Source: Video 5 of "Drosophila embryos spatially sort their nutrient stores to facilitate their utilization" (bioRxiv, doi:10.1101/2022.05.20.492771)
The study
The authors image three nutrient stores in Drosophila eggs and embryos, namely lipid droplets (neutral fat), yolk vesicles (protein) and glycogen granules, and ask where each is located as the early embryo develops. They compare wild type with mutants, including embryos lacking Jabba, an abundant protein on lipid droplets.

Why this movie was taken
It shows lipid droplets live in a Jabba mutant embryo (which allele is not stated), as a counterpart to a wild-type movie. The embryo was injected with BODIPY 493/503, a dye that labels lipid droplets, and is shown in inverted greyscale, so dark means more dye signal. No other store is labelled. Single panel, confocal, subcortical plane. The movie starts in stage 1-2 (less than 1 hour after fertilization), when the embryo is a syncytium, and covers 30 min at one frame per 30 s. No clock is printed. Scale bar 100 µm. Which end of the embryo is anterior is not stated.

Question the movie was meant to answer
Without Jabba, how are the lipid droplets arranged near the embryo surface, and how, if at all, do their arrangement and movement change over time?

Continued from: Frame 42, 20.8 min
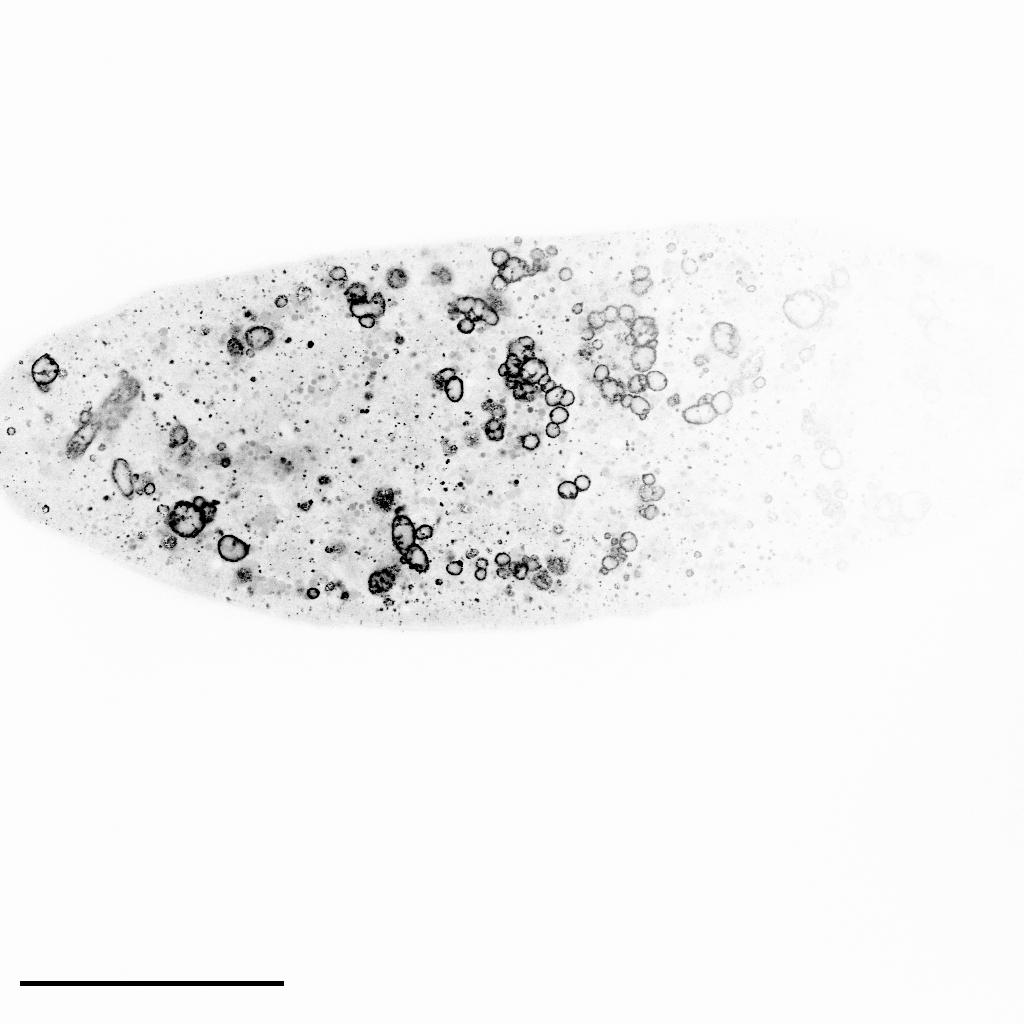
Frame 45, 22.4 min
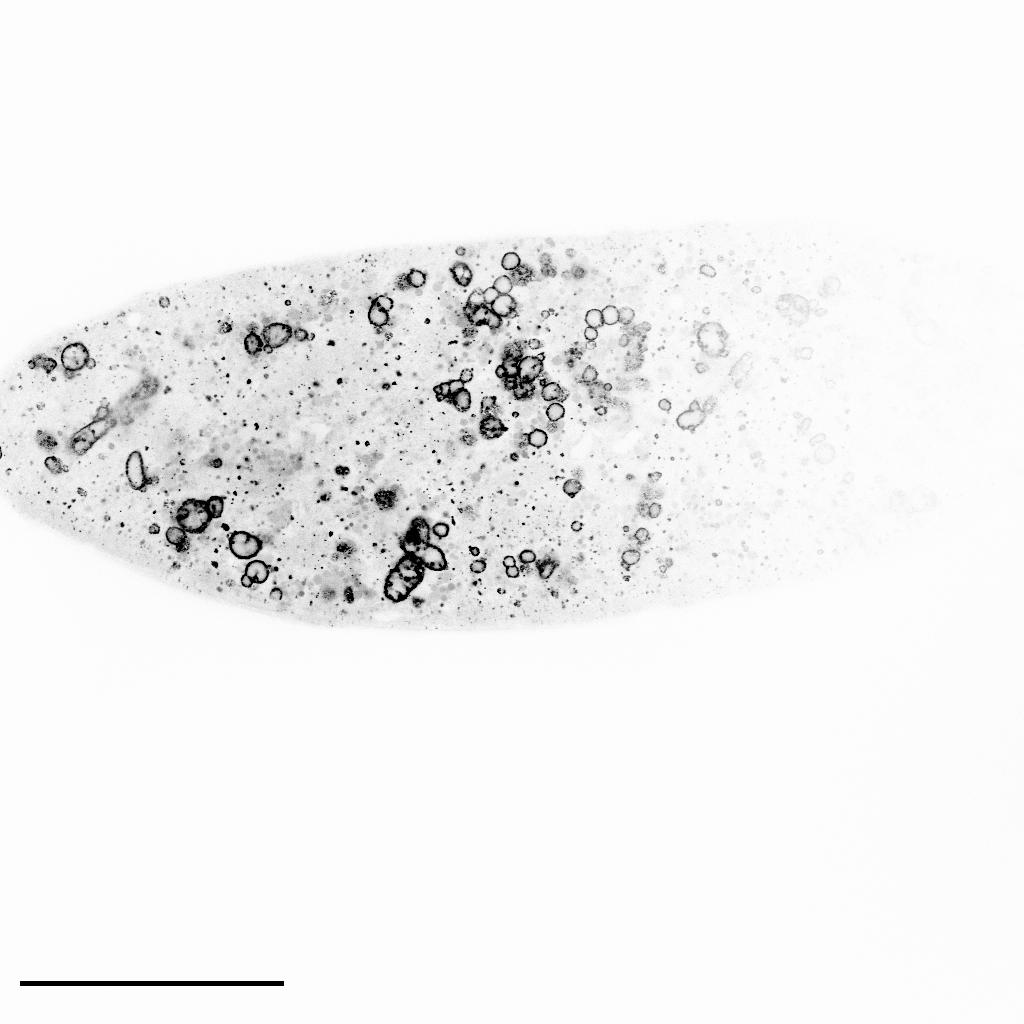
The second contraction-like flow is strengthening, and part of the cytoplasm is now converging on mid-embryo from both sides. A ring at the visible pole moves inward about 2, 4, then 6 µm in successive 30 s intervals, so the flow there nears the pace of the first. Bodies on the flank with the joined row total about 3–8 µm and also speed up; on the opposite flank toward mid-embryo they total about 9–11 µm. Beyond mid-embryo, dim rings away from that flank drift 4–6 µm the other way, toward the visible pole, while a ring on it still moves about 6 µm away, and clusters between the streams shift little. Convergence fits the known cortical contraction from both poles, though it does not span the whole width.

Converging surface cytoplasm must descend, and mid-embryo most of the loop of rings blurs and a touching pair shrinks to one mottled spot, suggesting sinking. Nearer the pole, material still rises opposite the row: one mottled cap opens into a large partitioned oval touching the elongated rings, another into a lobed ring. Contact may have existed below focus, so new sticking is unproven. Aggregates otherwise persist, with small droplets between them.

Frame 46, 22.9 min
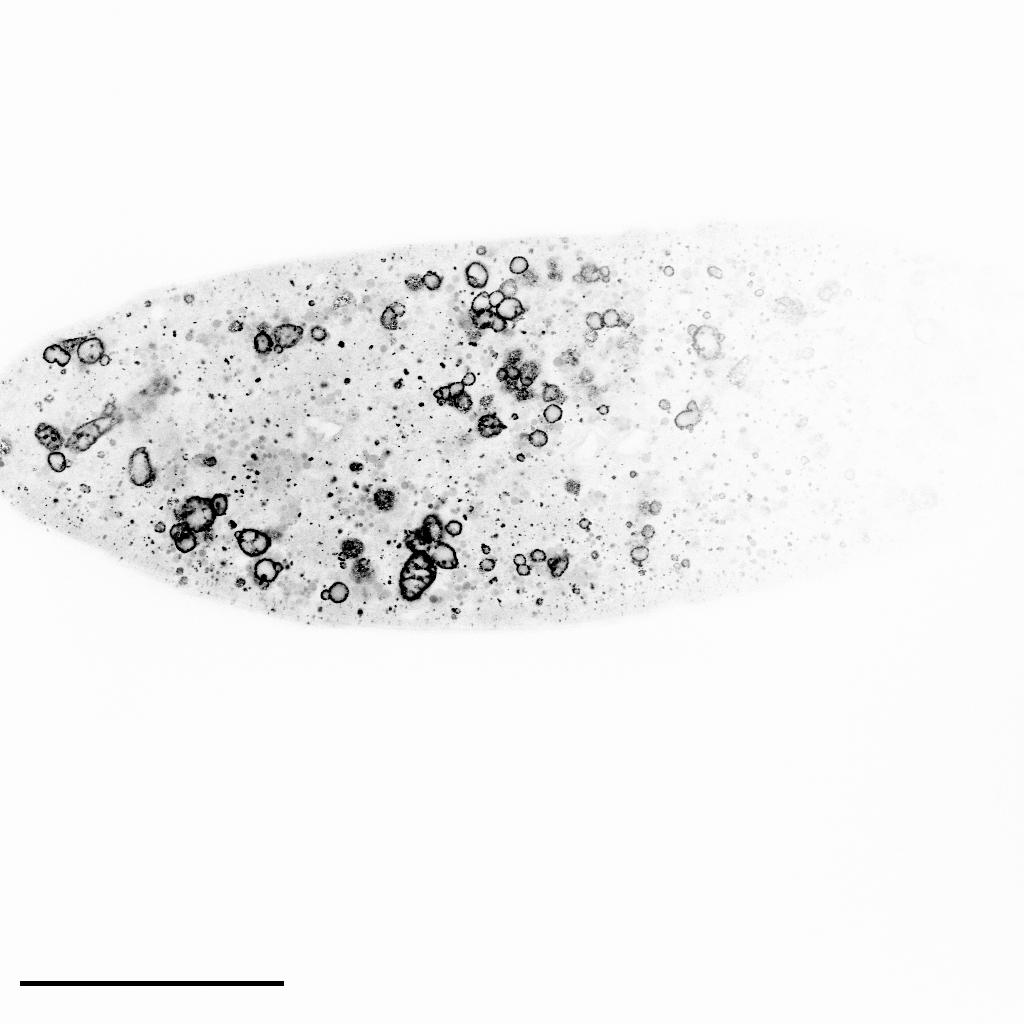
The second contraction-like flow is still spreading. Droplet-rimmed bodies along both flanks now move about 3–6 µm away from the visible pole in 30 s, while the ring near the pole holds at 5–6 µm, so it may be nearing peak speed there. Bodies near the midline shift only 0–2 µm, repeating the shear of the first flow. Beyond mid-embryo the opposing drift has weakened to about 1 µm, and some flank bodies there still move 3 µm away from the pole, so the convergence remains lopsided.

Vertical motion fits this circulation. Near the pole, mottled bodies open into clear rings, probably rising to replace departing surface cytoplasm. Mid-embryo, a large ring in the midline cluster turns mottled and neighbouring rings fade, suggesting sinking. Rising also continues on one flank, where a blur sharpens into a ring.

The large partitioned oval advances about 5 µm and pivots, still touching its elongated neighbours, so that contact withstands this flow. Small droplets remain scattered.

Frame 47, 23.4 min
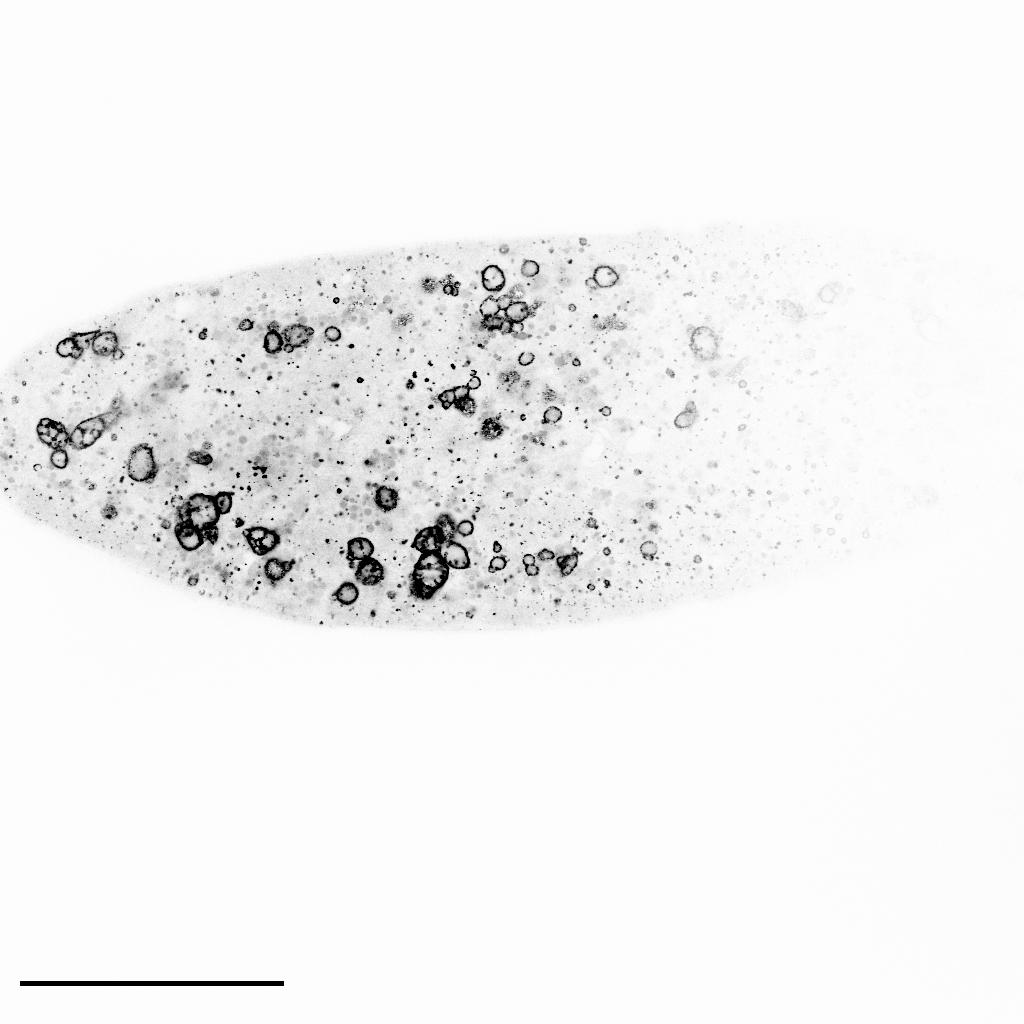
The second contraction-like flow has levelled off. Droplet-rimmed bodies along both flanks still travel about 3–6 µm away from the visible pole in 30 s, while bodies nearest the pole's midline slow to about 1–2 µm and the midline clusters shift only 0–2 µm. Beyond mid-embryo the opposing drift remains about 1 µm. The flow may be waning first near the pole, but one interval cannot show that.

Vertical circulation is clearer. Mid-embryo, a large many-cored cluster fades to a faint smudge and a nearby ring dims, probably sinking where surface cytoplasm slows. On the flank with the partitioned oval, two mottled caps open into dark-rimmed bodies that nearly touch, and a midline mottled body becomes a ring, probably rising.

A body that looked like a nearly simple ring now shows several compartments, so some rings are probably single slices through multi-core aggregates, with droplets packed between cores. The oval stays joined to its neighbours, and small droplets remain scattered.

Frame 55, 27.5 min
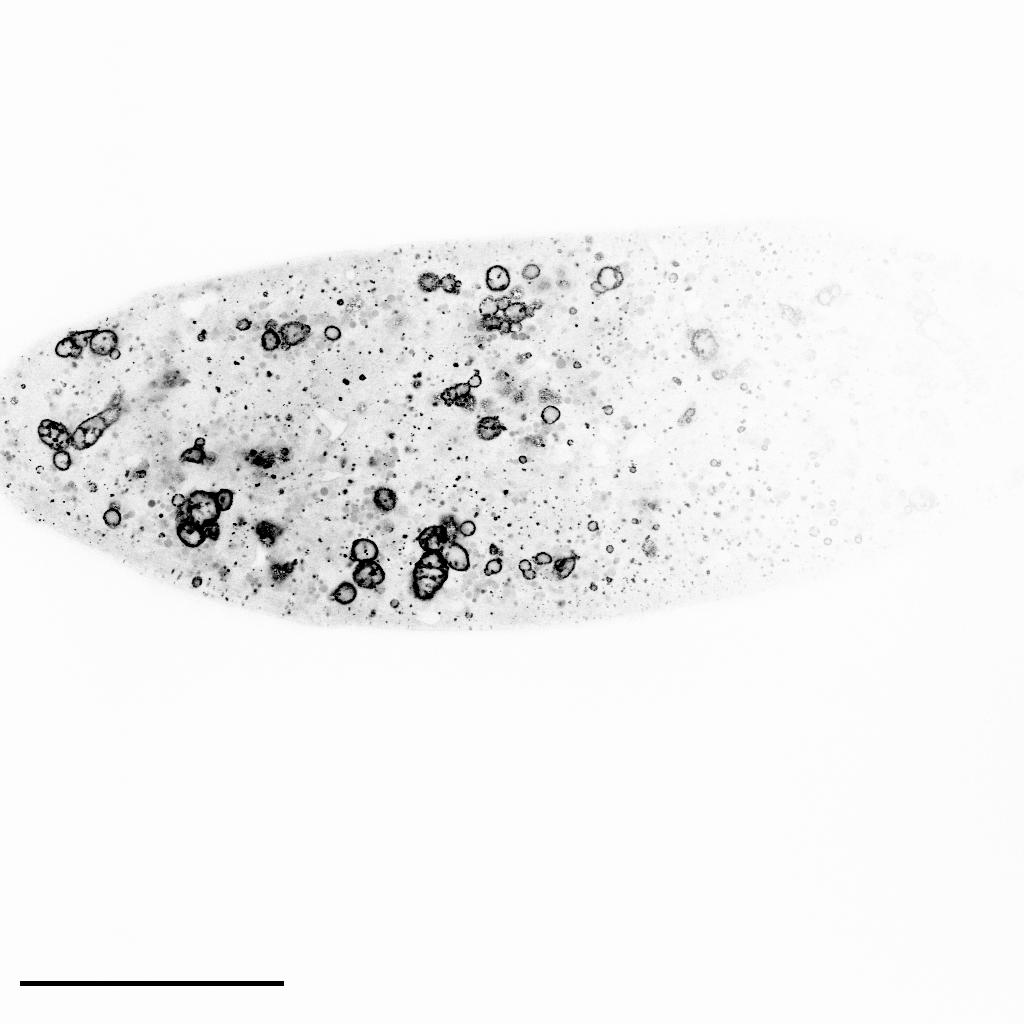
The second contraction-like flow has stopped, and the cytoplasm has been nearly still for about three minutes. Droplet-rimmed bodies on the flanks advance another 2–4 µm by 23.9 min, then shift or recoil by only about 1 µm. The first flow also ended in a pause with slight recoil, so the burst-and-rest pattern has now repeated. The peaks lie roughly 15 min apart, longer than the 8–10 min usual for early nuclear cycles, so a link to that clock remains a guess. If the pattern holds, flow back toward the visible pole should follow.

Slow vertical movement continues. Near the pole, a large oval ring shrinks to a mottled patch over several frames and almost vanishes while a mottled neighbour gains an outline. That fits coated bodies leaving and entering focus. Two bodies on the darkest flank turn mottled, but a touching pair on the opposite flank sharpens.

The partitioned oval stays joined to its neighbours, and small droplets remain scattered. Neither flow nor rest has visibly dispersed the clusters.

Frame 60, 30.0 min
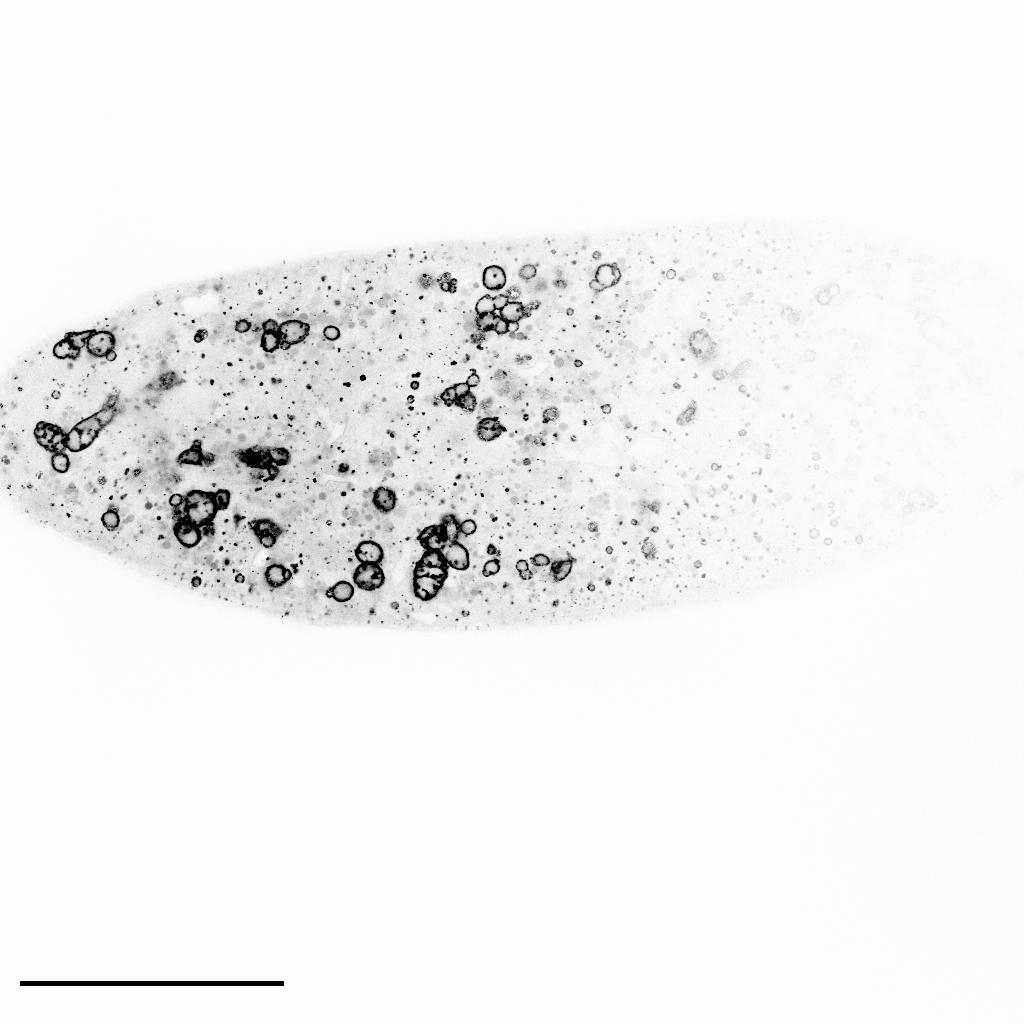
The cytoplasm stays almost at rest, with only a faint start of the return flow I predicted. Droplet-rimmed bodies near the visible pole creep about 1–2 µm toward it over 2.5 min, while the large partitioned oval hardly moves. The direction fits, but the first reversal reached 8–15 µm in one minute at a similar delay, so a second full cycle is not shown.

Vertical movement continues. On the dark flank, a mottled patch opens gradually into a ring, another reveals rounded lobes, and a dark cluster near the midline enlarges and sharpens, probably all rising. Elsewhere a pair fades and a small ring turns mottled, probably sinking.

Over these 30 min, many droplets lacking Jabba stay packed around unlabelled cores, in aggregates that survive flow and rest, while others remain scattered. Flow moves the aggregates without visibly dispersing them. Jabba may therefore normally limit droplet adhesion to other stores, but that needs the wild-type comparison and a core label.

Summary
In this syncytial embryo, cytoplasmic flow carries fat stores through a shared interior. Without Jabba, many lipid droplets sit as rims around unlabelled cores from the first frame, with other small droplets scattered between. The coated bodies move as units. Slow drift (0–6 min) grew into flow away from the visible pole, fastest near 8 min, then stopped by about 9 min with slight recoil. Flow reversed near the pole from about 14 min and spread along the dark flank to mid-embryo by 15–16 min, while deep aggregates, including a long midline chain, rose into focus; an apparent inner counterflow followed. A second flow away from the pole began near 18 min, peaked near 23 min and stopped by about 24 min; only faint return creep followed. Cortical contraction probably drives this circulation, as in other work on early cycles (PMC10645513), but neither cortex nor nuclei are labelled. Switches between mottled patches and rings mostly reflect bodies crossing the focal plane. Chains and clusters withstand flow and rest, with no clear dispersal.

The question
Mostly answered for arrangement, partly for movement. Many droplets decorate large rings and multi-lobed clusters from 0.0 to 30.0 min, while others remain scattered. The study's wild-type movie instead shows fine droplets dispersed around pale unlabelled bodies, without dark rims, so loss of Jabba is the likely cause, although each genotype is one embryo here. The aggregates change position, orientation and depth, drifting one way (8 min), partly reversing (14–17 min), then drifting again (18–24 min), without visibly breaking up. Flow explains most aggregate movement. Small droplets moved too far between 30 s frames to follow, so motor transport remains untested, and one plane cannot establish net redistribution. This label cannot identify the cores; in other work, droplets lacking Jabba form rings on glycogen granules (PMC10449164), so these are probably glycogen.

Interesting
1. Two droplet populations coexist throughout. Cores may offer limited binding surface, or only some droplets may be adhesive. I am confident that both exist, not why. At cellularization, about 8% of droplets in Jabba mutants were reported free of glycogen and highly mobile (PMC10449164). More small droplets become detectable here as overall dye signal rises, so release cannot be inferred. Label glycogen alongside BODIPY, track droplets at one-second intervals, and restore Jabba to see whether coats are lost.

2. Clusters look more multi-lobed at 30.0 min than at 0.0 min: in the better-stained region, coated bodies in focus fall from about 37 to 28 and the largest grows from about 380 to 510 µm². Converging flow may bring coated bodies together, with droplets acting as glue. My confidence is low, because counts fluctuate and deep clusters also rise into view. Volume imaging over time would separate sticking from changes in focus.

3. Flow pulses peak about 15 min apart, whereas the wild-type movie pulses about every 9 min, with only weak recoil between pulses and no comparable poleward surge. The study's deeper movie of another Jabba embryo shows bursts about every 17–20 frames, roughly 9 min at the stated frame rate, so slow pulsing is probably particular to this embryo, perhaps from temperature or injection, rather than a consequence of Jabba loss. Two pulses give low confidence in any rhythm. Image nuclei and myosin together in wild-type and mutant embryos at a controlled temperature, with uninjected controls, and test whether blocking cell-cycle progression stops the pulses.

